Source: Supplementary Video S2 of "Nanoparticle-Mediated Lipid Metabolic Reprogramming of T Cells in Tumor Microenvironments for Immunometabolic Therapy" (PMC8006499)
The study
The authors make polymer nanoparticles that carry fenofibrate, a drug that acts on PPARα and lipid metabolism, and coat them with an anti-CD3e antibody fragment so that they target T cells (aCD3/F/ANs). They test how these affect mouse T cells when glucose is scarce, as in tumours.

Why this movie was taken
It is one of two recordings of T cells with B16F10 mouse melanoma cells, one with untreated T cells and one with aCD3/F/AN-treated T cells. By file order this is the treated one; no label in the frames confirms it. The T cells came from spleens of tumour-bearing mice, were exposed to B16F10 lysate, then nanoparticles, then low-glucose medium with palmitate. T cells are stained with CellTracker Green CMFDA (green), melanoma cells with CellTracker Red CMTPX (red), mixed 100:1. Single panel: fluorescence over what appears to be a transmitted-light image, Operetta imaging system. The clock runs from 00:00 to 44:56, read as hours:minutes (the paper states 45 h). No scale bar.

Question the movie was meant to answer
How do the T cells and melanoma cells behave together over this period?

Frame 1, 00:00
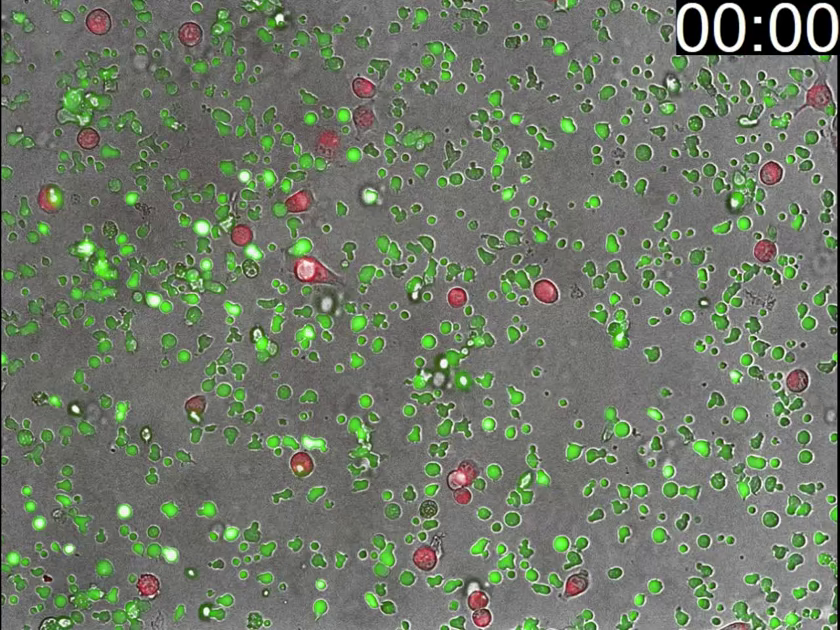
Splenic T cells and B16F10 melanoma cells have just been put together, and they are still mostly separate, with the tumour cells only starting to attach. CMFDA marks hundreds of small T cells and CMTPX about two dozen larger melanoma cells, so T cells are in great excess. Both dyes load into living cells and report identity. Their loss can mean leakage, bleaching, export or dilution by division, so neither reports activation or, alone, death.

From other work, a cytotoxic T cell crawls until its receptor recognises tumour peptide on MHC, then forms a synapse and delivers perforin and granzymes. Motility and killing cost energy, normally supplied largely by glycolysis. Fenofibrate, through PPARα, should favour fatty-acid oxidation, so this movie, presumably the treated arm, asks whether such T cells can contain the melanoma over 45 hours.

Many T cells are irregular or elongated, suggesting motility, while others are round; several form clumps, which could reflect activation or simple aggregation. In the companion recording, by file order the untreated one, T cells start about a third smaller in outline and somewhat rounder (25% clearly elongated against 34% here). Stronger prior stimulation could explain that, as could focus or settling. Most melanoma cells are round, as expected soon after plating, but a few have spread. Some T cells touch or overlie tumour cells, though at this density chance contact is likely. A few grainy, weakly stained cells are probably already dying. A single frame cannot show killing.

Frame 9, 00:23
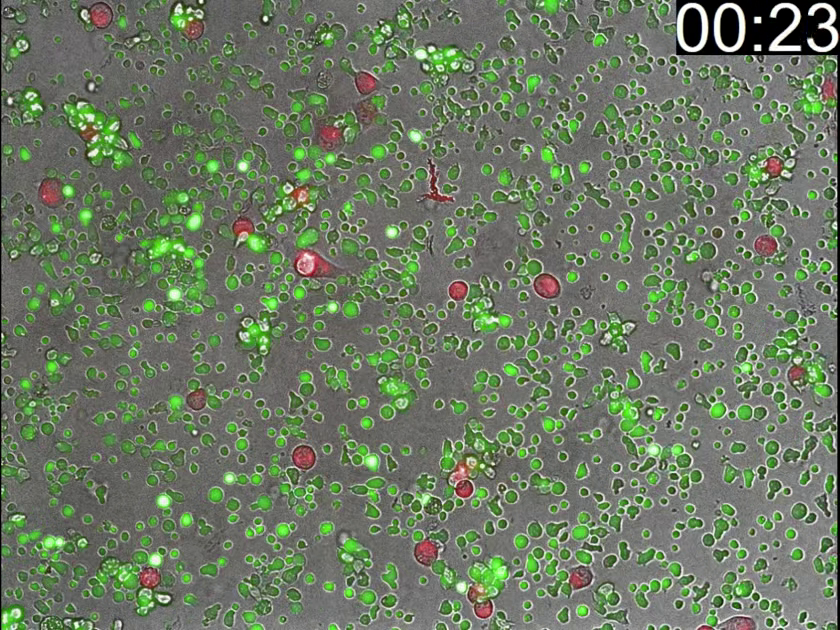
T cells are gathering into compact clusters, several of them on melanoma cells, within 23 minutes. At least half a dozen tumour cells that were largely bare are now partly covered, most clearly between 00:11 and 00:23, while the melanoma cells themselves hardly move. The T cells therefore do the assembling, by crawling or by settling onto targets and sticking. Cells are still sinking from suspension: free T cells become more numerous, and a branched CMTPX-positive cell is suddenly present at 00:23 where there was none before. It probably landed already branched, since it had no time to spread on the dish.

Adhesion, probably LFA-1 binding ICAM-1, may hold the clusters together, with antigen recognition possibly strengthening it. But some clusters contain no visible melanoma cell, and several melanoma cells remain almost uncontacted, so recognition alone does not explain the pattern. T cell–T cell adhesion, or residual anti-CD3 particles bridging cells, could contribute.

Two T cells that overlay round melanoma cells at the start were gone by 00:11, supporting chance contact there. The engaged melanoma cells keep their CMTPX where visible, so killing is not yet evident.

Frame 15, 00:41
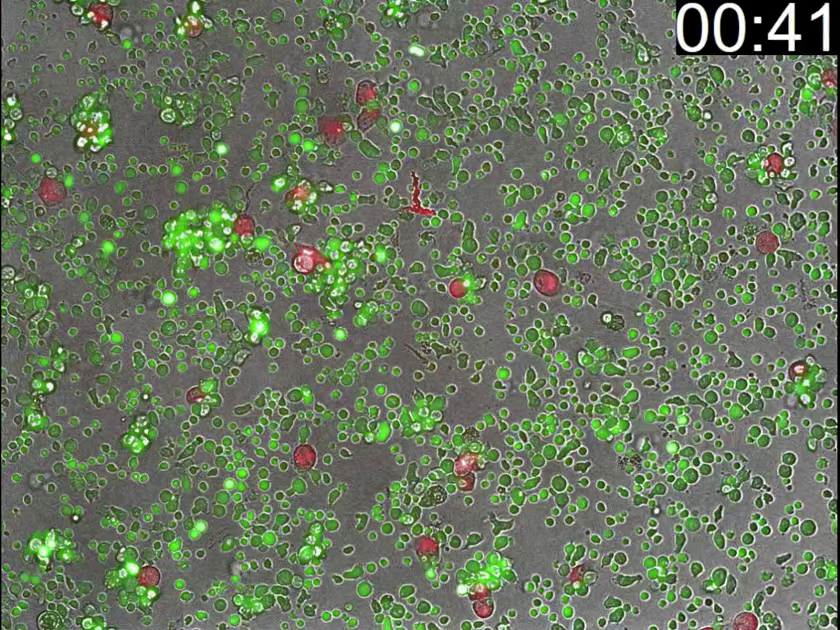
T cells are now recruiting one another into larger aggregates, and the biggest gains are beside melanoma cells. The spread melanoma cell has gone from nearly bare to having a cluster of a few dozen T cells packed against its tail by 00:41, and a loose group near a round melanoma cell has condensed into a large cluster touching it. Eighteen minutes is too short for division to explain this growth, so T cells must be crawling in and small clusters merging.

T cells mostly pile up on one side of a target, which suggests they join cells already attached. In other work, engaged cytotoxic T cells attract more with CCL3 and CCL4; here, plain T cell–T cell stickiness could do the same. Contacts remain selective or partly random: several round melanoma cells are still nearly bare, and a star-shaped T cell-only cluster is no longer in its place. Almost nothing moves between 00:29 and 00:35, probably a repeated image rather than a pause. Visible melanoma cells keep their CMTPX, so there is still no clear killing.

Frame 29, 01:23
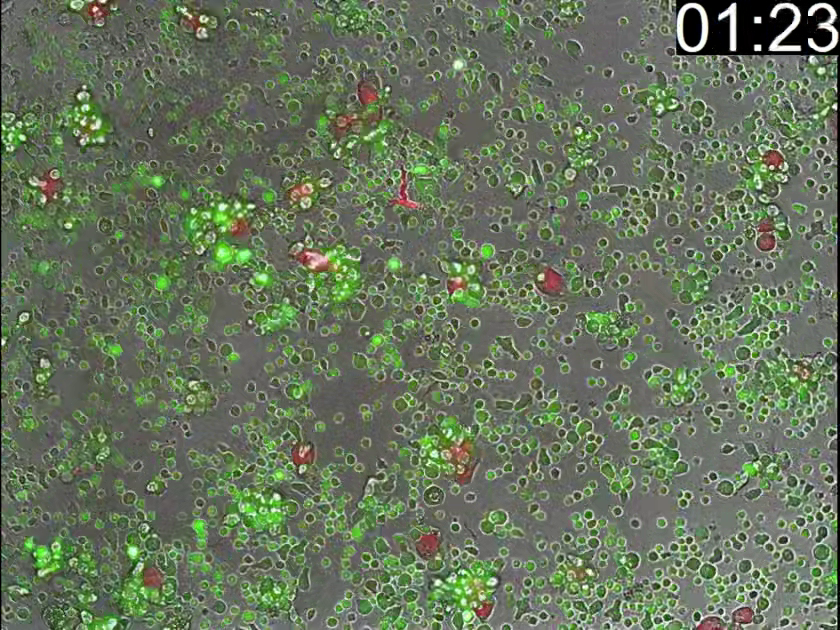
T cells have now extended their clustering to melanoma cells that were nearly bare at 00:41, so early avoidance of those targets was partly a matter of search time. A round melanoma cell toward the left edge gains a rosette of T cells, first evident at 01:11, another near the right edge acquires a cluster, and the upper pair becomes flanked by a loose one. The large aggregate has shifted until it overlaps its melanoma neighbour, consistent with contact-driven packing. The spread melanoma cell, still alongside its cluster, has lengthened, so it is probably still remodelling its cytoskeleton.

Recognition is still not the whole explanation: new T cell-only clusters have formed, and at least two melanoma cells remain almost free.

CMTPX has faded or become hidden in two or three small, T cell-covered melanoma cells. Dye leakage from killing is possible, but overlying T cells could mask it. CMFDA is dimmer across free T cells too, suggesting bleaching, dye loss or focus drift rather than a change in activation.

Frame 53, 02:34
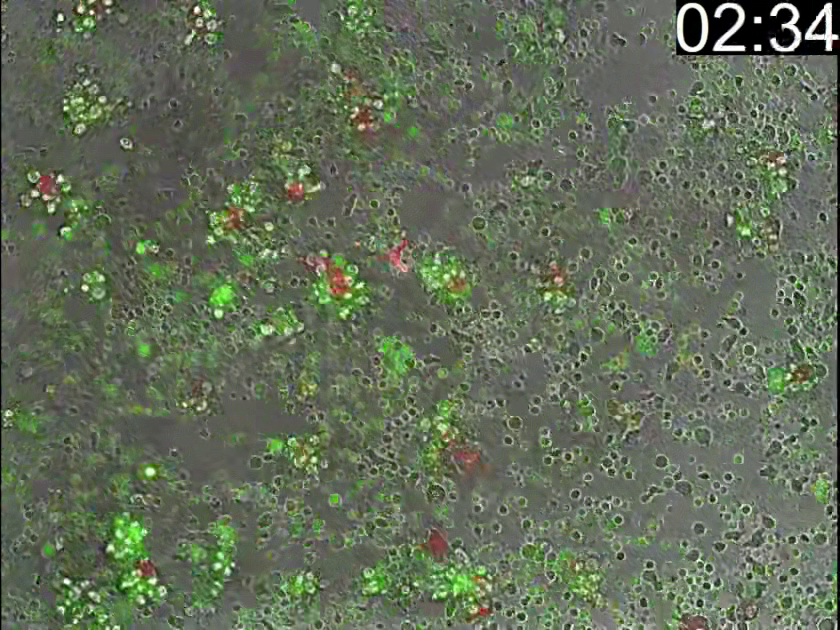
T cells are now closing in on melanoma cells that had stayed almost bare, and the newly engaged cells become hard to follow under them. The round cell left of centre carried only one or two T cells until 02:11, acquired a cluster by 02:22, and shows almost no visible CMTPX at 02:34. Perforin damage could do this, but it is weak evidence of killing: T cells now cover the cell, and the whole view loses about a fifth of its CMTPX-positive area in the same step. In the companion recording, melanoma cells that stay intact and spread also lose most visible CMTPX within about two and a half hours. The central round cell and the right-hand pair were likewise engaged late, around 02:11 to 02:22. This abrupt filling fits cooperative recruitment once a few T cells hold on.

Melanoma cells are not merely passive targets: the branched one crawled several cell widths, ending beside a T cell-covered neighbour, with its CMTPX retained.

Free T cells look much dimmer for CMFDA than clustered ones, probably because clusters stack several cells deep; activation need not be involved. T cell-only clusters persist, so adhesion without a tumour target continues.

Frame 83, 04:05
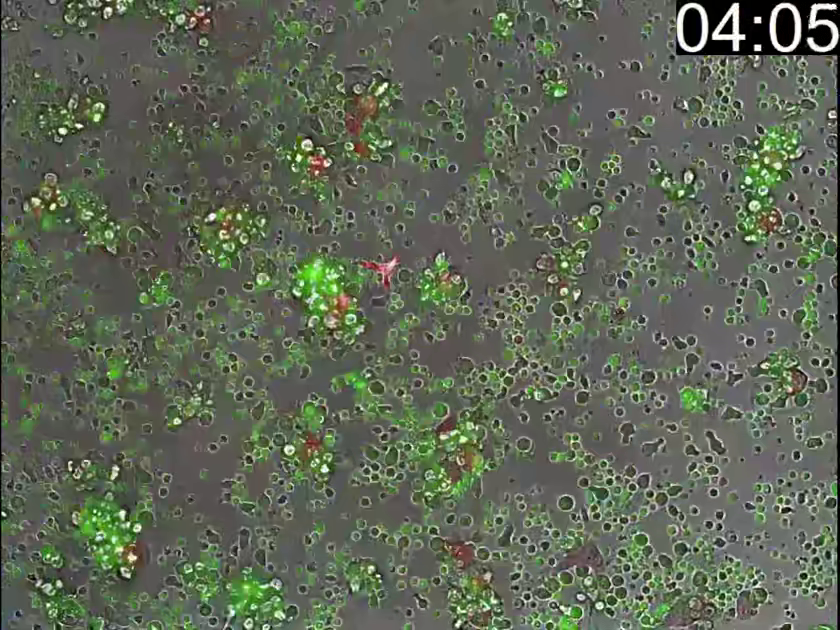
T cells are now moving as whole clusters and consolidating around melanoma cells. The dense T cell-only cluster left of the central tumour aggregate travels several cell widths, touches it by about 03:22 and has joined it by 03:46, so this aggregate grows partly by merger. Attraction by chemokines from engaged T cells is possible, but random drift followed by sticking would look similar. Another T cell-only cluster, below it, shifts and then loosens after 03:35; tumour contact may help stabilise such groups.

The branched melanoma cell touches its T cell-covered neighbour around 03:05, then pulls away, still motile, CMTPX-bright and nearly free of T cells.

The melanoma cell left of centre that had lost its visible CMTPX at 02:34 shows it again from 03:05 and is as bright as before contact by 04:05, still ringed by T cells. It had been hidden, not emptied, so the suspected kill did not happen. The cell right of centre fades between 03:46 and 04:05, but after this example, fading under T cells cannot be read as death. Killing remains unproven.

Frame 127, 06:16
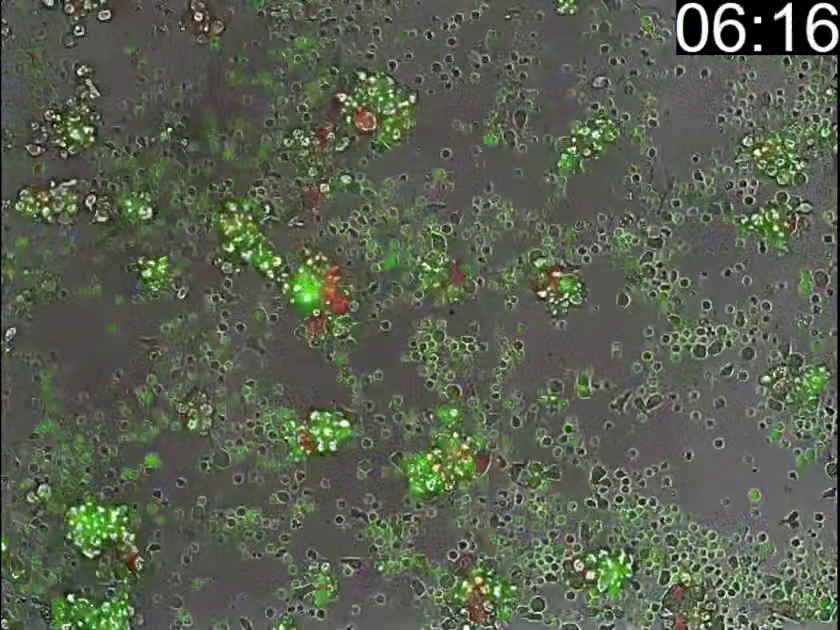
The motile branched melanoma cell has now ended up inside the central aggregate. It shortens its processes by 04:23, touches the T cell cluster by 04:47, and by 05:34 lies against the melanoma cell already there, forming one CMTPX-positive patch beside the T cells. So contact is partly made by the tumour cell's own movement. The joined cells keep their dye, with no sign of killing.

T cells continue consolidating: the cluster up and left stretches toward this aggregate from about 05:59, nearly bridging the gap, and T cells pack more tightly around the uppermost melanoma cell by 06:16. Gaps are opening between patches of free T cells, consistent with recruitment and mutual adhesion, though drift could also redistribute loose cells. Some groups remain loose, including one at lower left that tightens and then loosens again.

The T cell-contacted melanoma cells right of centre are clearly CMTPX-positive at 06:16, so the fading there at 04:05 was probably masking or focus, not death.

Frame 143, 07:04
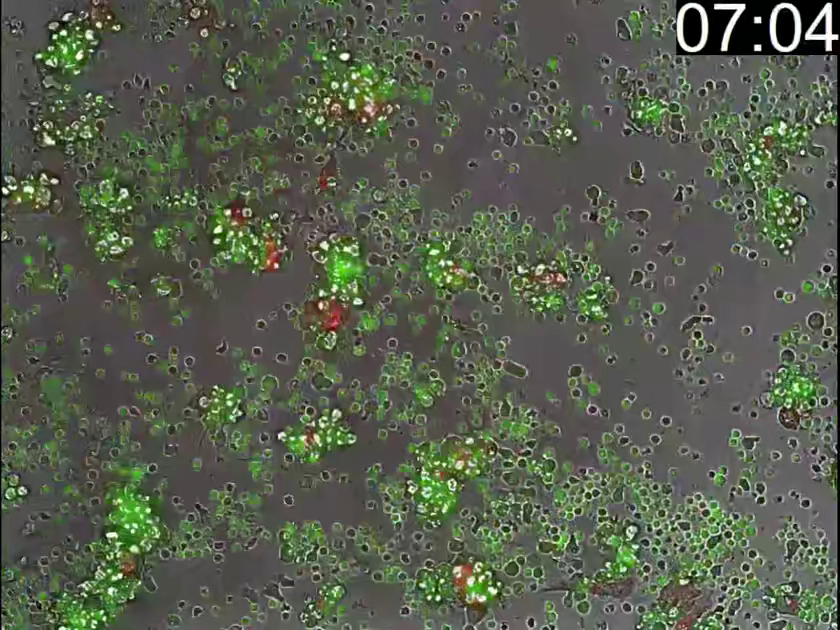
T cell clusters are now exchanging partners, so their mergers are partly reversible. The cluster up and left of the central aggregate bridges to it by 06:34, then the two part between 06:40 and 06:46. One CMTPX-positive melanoma cell, possibly the branched one, leaves with the upper-left cluster while at least one stays behind. The melanoma incorporation I described at 06:16 was therefore temporary if this is the same cell. Tumour cell crawling, pulling by attached T cells, or both could cause the transfer; the retained dye argues against overt membrane rupture.

Elsewhere T cells keep consolidating: the two lower-left clusters join around a melanoma cell into a continuous band, the two upper-right clusters also connect, and a T cell cluster migrates toward the melanoma cell right of centre. Near the lower right, broad, dim melanoma cells look flattened, consistent with continuing substrate adhesion. T cells increasingly cover the uppermost melanoma cell, so its reduced CMTPX is probably masking. Killing remains unproven.

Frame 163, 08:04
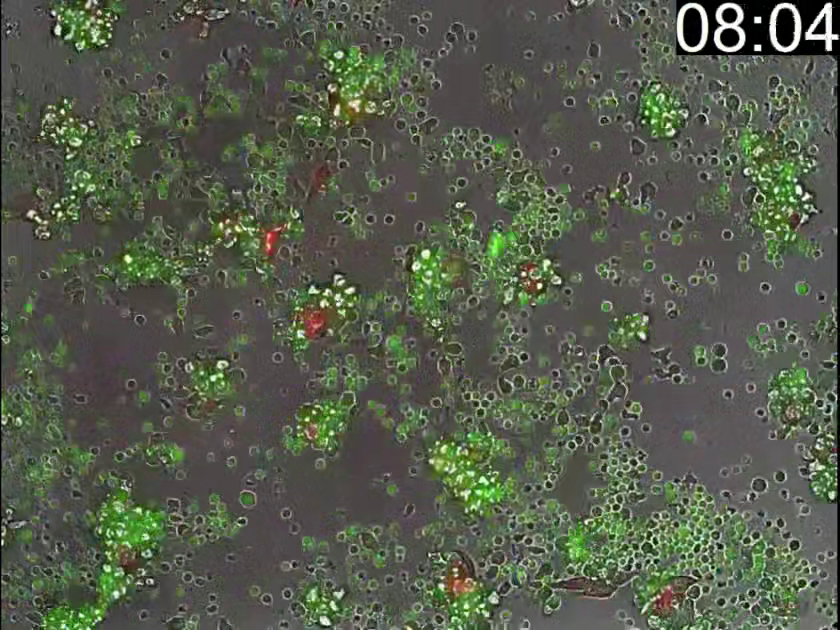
T cells are now leaving melanoma cells as well as gathering on them, so an attached cluster is not a committed killing unit. The dense clump on the central melanoma cell lets go between about 07:10 and 07:34, then travels more than ten T cell diameters past a neighbouring cluster, ending near the melanoma cell right of centre. It moves while its former target stays put and keeps its CMTPX and a smaller T cell group. Collective crawling could do this, but loose T cells also shift, so medium flow carrying a weakly anchored clump is equally plausible.

The upper-left melanoma pair likewise loses most of its T cells; one is now elongated, CMTPX-bright and largely exposed, so this contact did not produce overt dye loss.

Elsewhere adhesion still wins: the two-lobed cluster below centre compacts into one mass by 07:46, and its melanoma signal becomes hard to see, possibly through masking. A spread spindle-shaped melanoma cell persists at lower right. Killing remains unproven.

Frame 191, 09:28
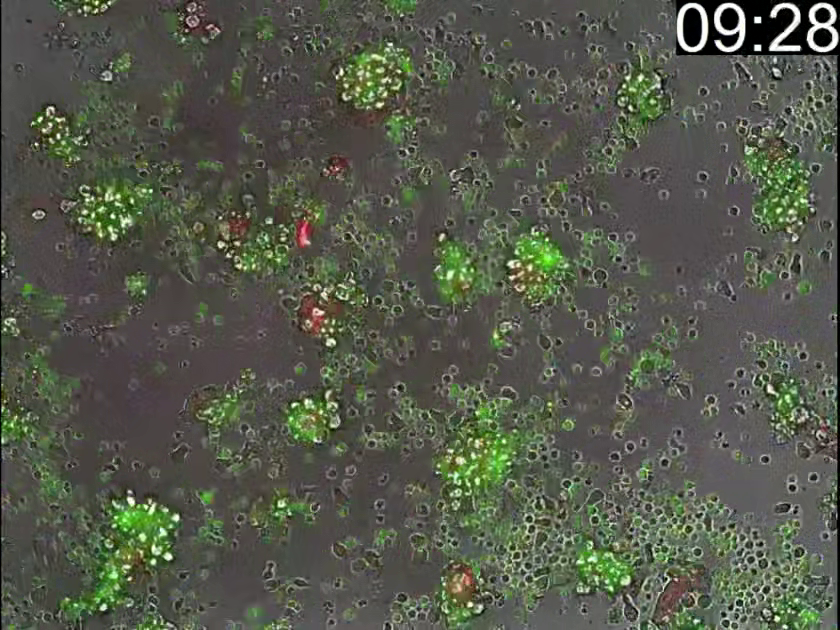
T cells are now passing from one target to another as a group, while looser neighbourhoods condense with or without a visible melanoma cell. The dense clump that left the central melanoma cell is pressed against the melanoma cell right of centre by 08:22, and the two form one tight aggregate by 09:28. A T cell group can therefore quit one tumour cell and engage another within about two hours, whether it crawled or was carried. At upper left, a scattered band of T cells contracts mainly between 08:58 and 09:28 into a rosette with no evident tumour cell, so T cell–T cell adhesion remains sufficient. Elsewhere, the cluster left of centre loosens, showing that condensation is still reversible.

The exposed, elongated melanoma cell is recovered by T cells, dims around 08:46 to 08:58, then is CMTPX-bright again at 09:28. Faint CMTPX also reappears at the margin of the compact cluster below centre. Both support masking rather than dye leakage.

A dim, nearly T cell-free melanoma cell below the uppermost cluster shortens into a small, grainy body. This could be early death, detachment or rounding for mitosis. At lower right, another melanoma cell looks broader, consistent with continued spreading. Killing remains unproven.

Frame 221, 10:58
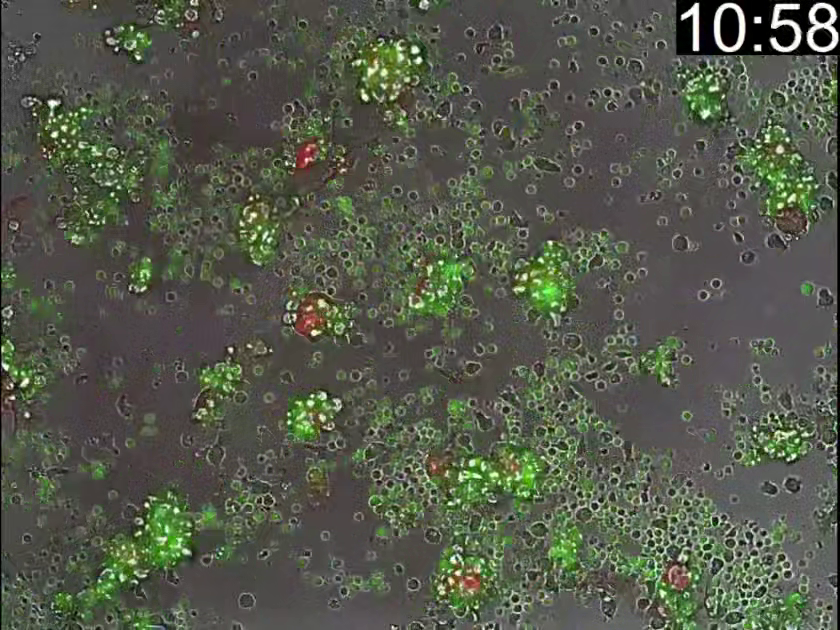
T cell clusters are still pulling apart and re-forming, and the melanoma cells inside them are alive enough to keep moving and changing shape. The tumour-free rosette at upper left breaks open by 09:46 and ends as a loose group reaching the cluster above it, so T cell–T cell adhesion alone did not hold it. By contrast, the compact cluster below centre stretches into two lobes, and CMTPX-positive cells emerge at its left margin from 09:58 and in the other lobe. In the central cluster, a melanoma cell also appears, disappears and reappears. These cells kept their dye, so masking had hidden them.

The bright, elongated melanoma cell lines up with a thin, dim process from 09:46 to 10:28, then shortens. The process lies where the grainy body was, so that cell may have re-spread rather than died. At lower right, the broad melanoma cell retracts by 09:46 and is round and CMTPX-bright beside T cells at 10:58. Mitotic rounding, loss of adhesion or early injury could explain this; killing remains unproven.

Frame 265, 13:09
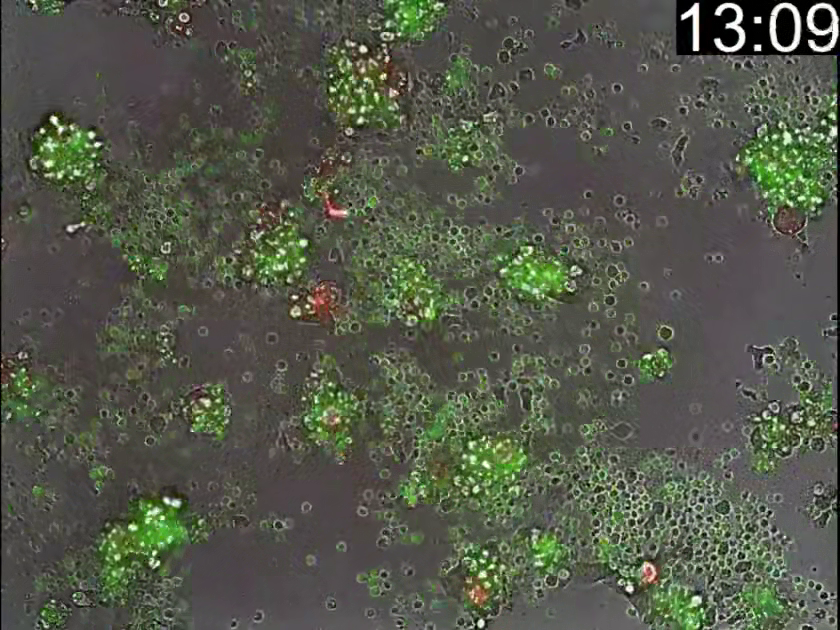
T cells are now compacting several loose aggregates into dense masses, while two melanoma cells change in ways that could be injury. The two upper-right clusters bridge by 11:45 and are one mass by about 12:21, leaving a round, dim melanoma cell exposed at its edge. The upper-left T cells do not simply rebuild their rosette: they run together with the cluster above, which carries some CMTPX signal, and the combined group is one compact ball by 13:09. This fits a tumour-containing neighbour helping to stabilise them, though simple adhesion would suffice.

The melanoma cell left of the central cluster becomes large and round from 11:21, looks two-lobed at 12:21, then collapses into an irregular, grainy, CMTPX-positive body by 12:45. Swelling and blebbing after T cell attack could produce this, but so could division followed by re-spreading. At lower right, the rounded melanoma cell shrinks and brightens without visibly dividing for over two hours; this makes mitosis less likely and apoptotic condensation more plausible, though simple detachment remains possible.

The bright elongated melanoma cell moves down beside a T cell cluster, rounds, then appears as a thin crescent from 12:21. Its state is uncertain, and killing is still unproven.

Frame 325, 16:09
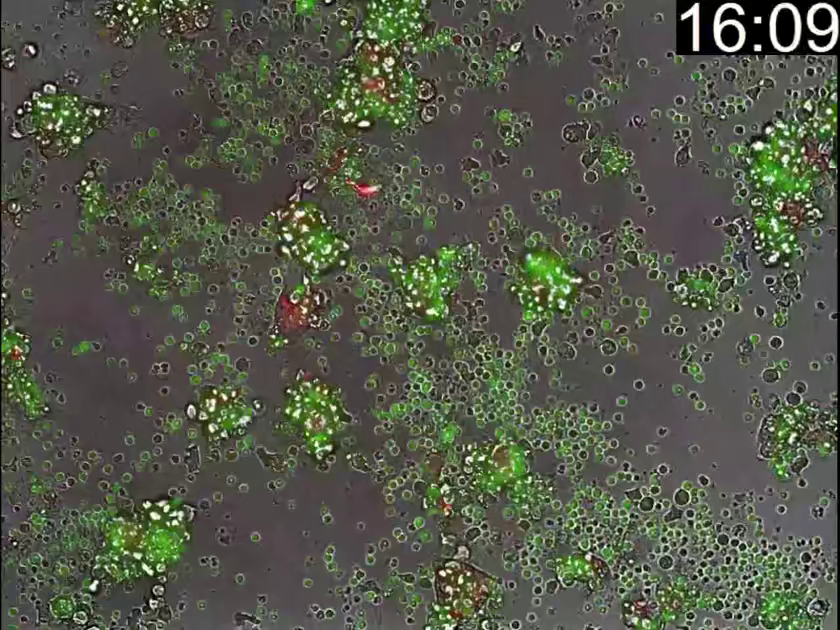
T cells are still building clusters around melanoma cells, but several targets continue to move and reshape beneath them. The top two clusters join by about 15:39, and the upper-right mass lengthens as its exposed melanoma cell becomes harder to separate from the T cells from about 15:09; CMTPX patches remain within it at 16:09.

The grainy melanoma body below the central-left cluster keeps its dye for three hours and broadens into an angular shape by 16:09. That favours re-spreading over the lethal collapse I considered at 13:09. The bright crescent cell also keeps CMTPX despite touching a T cell cluster around 15:39, then lies apart from it, so this contact caused no overt membrane rupture.

The condensed lower-right melanoma cell dwindles from 14:09 to small CMTPX-positive remnants among T cells. Apoptotic fragmentation is plausible, making this the stronger killing candidate, though T cell cover could hide an intact cell. Meanwhile, the upper-left rosette loosens around 15:09 and partly recompacts, so its adhesion remains reversible.

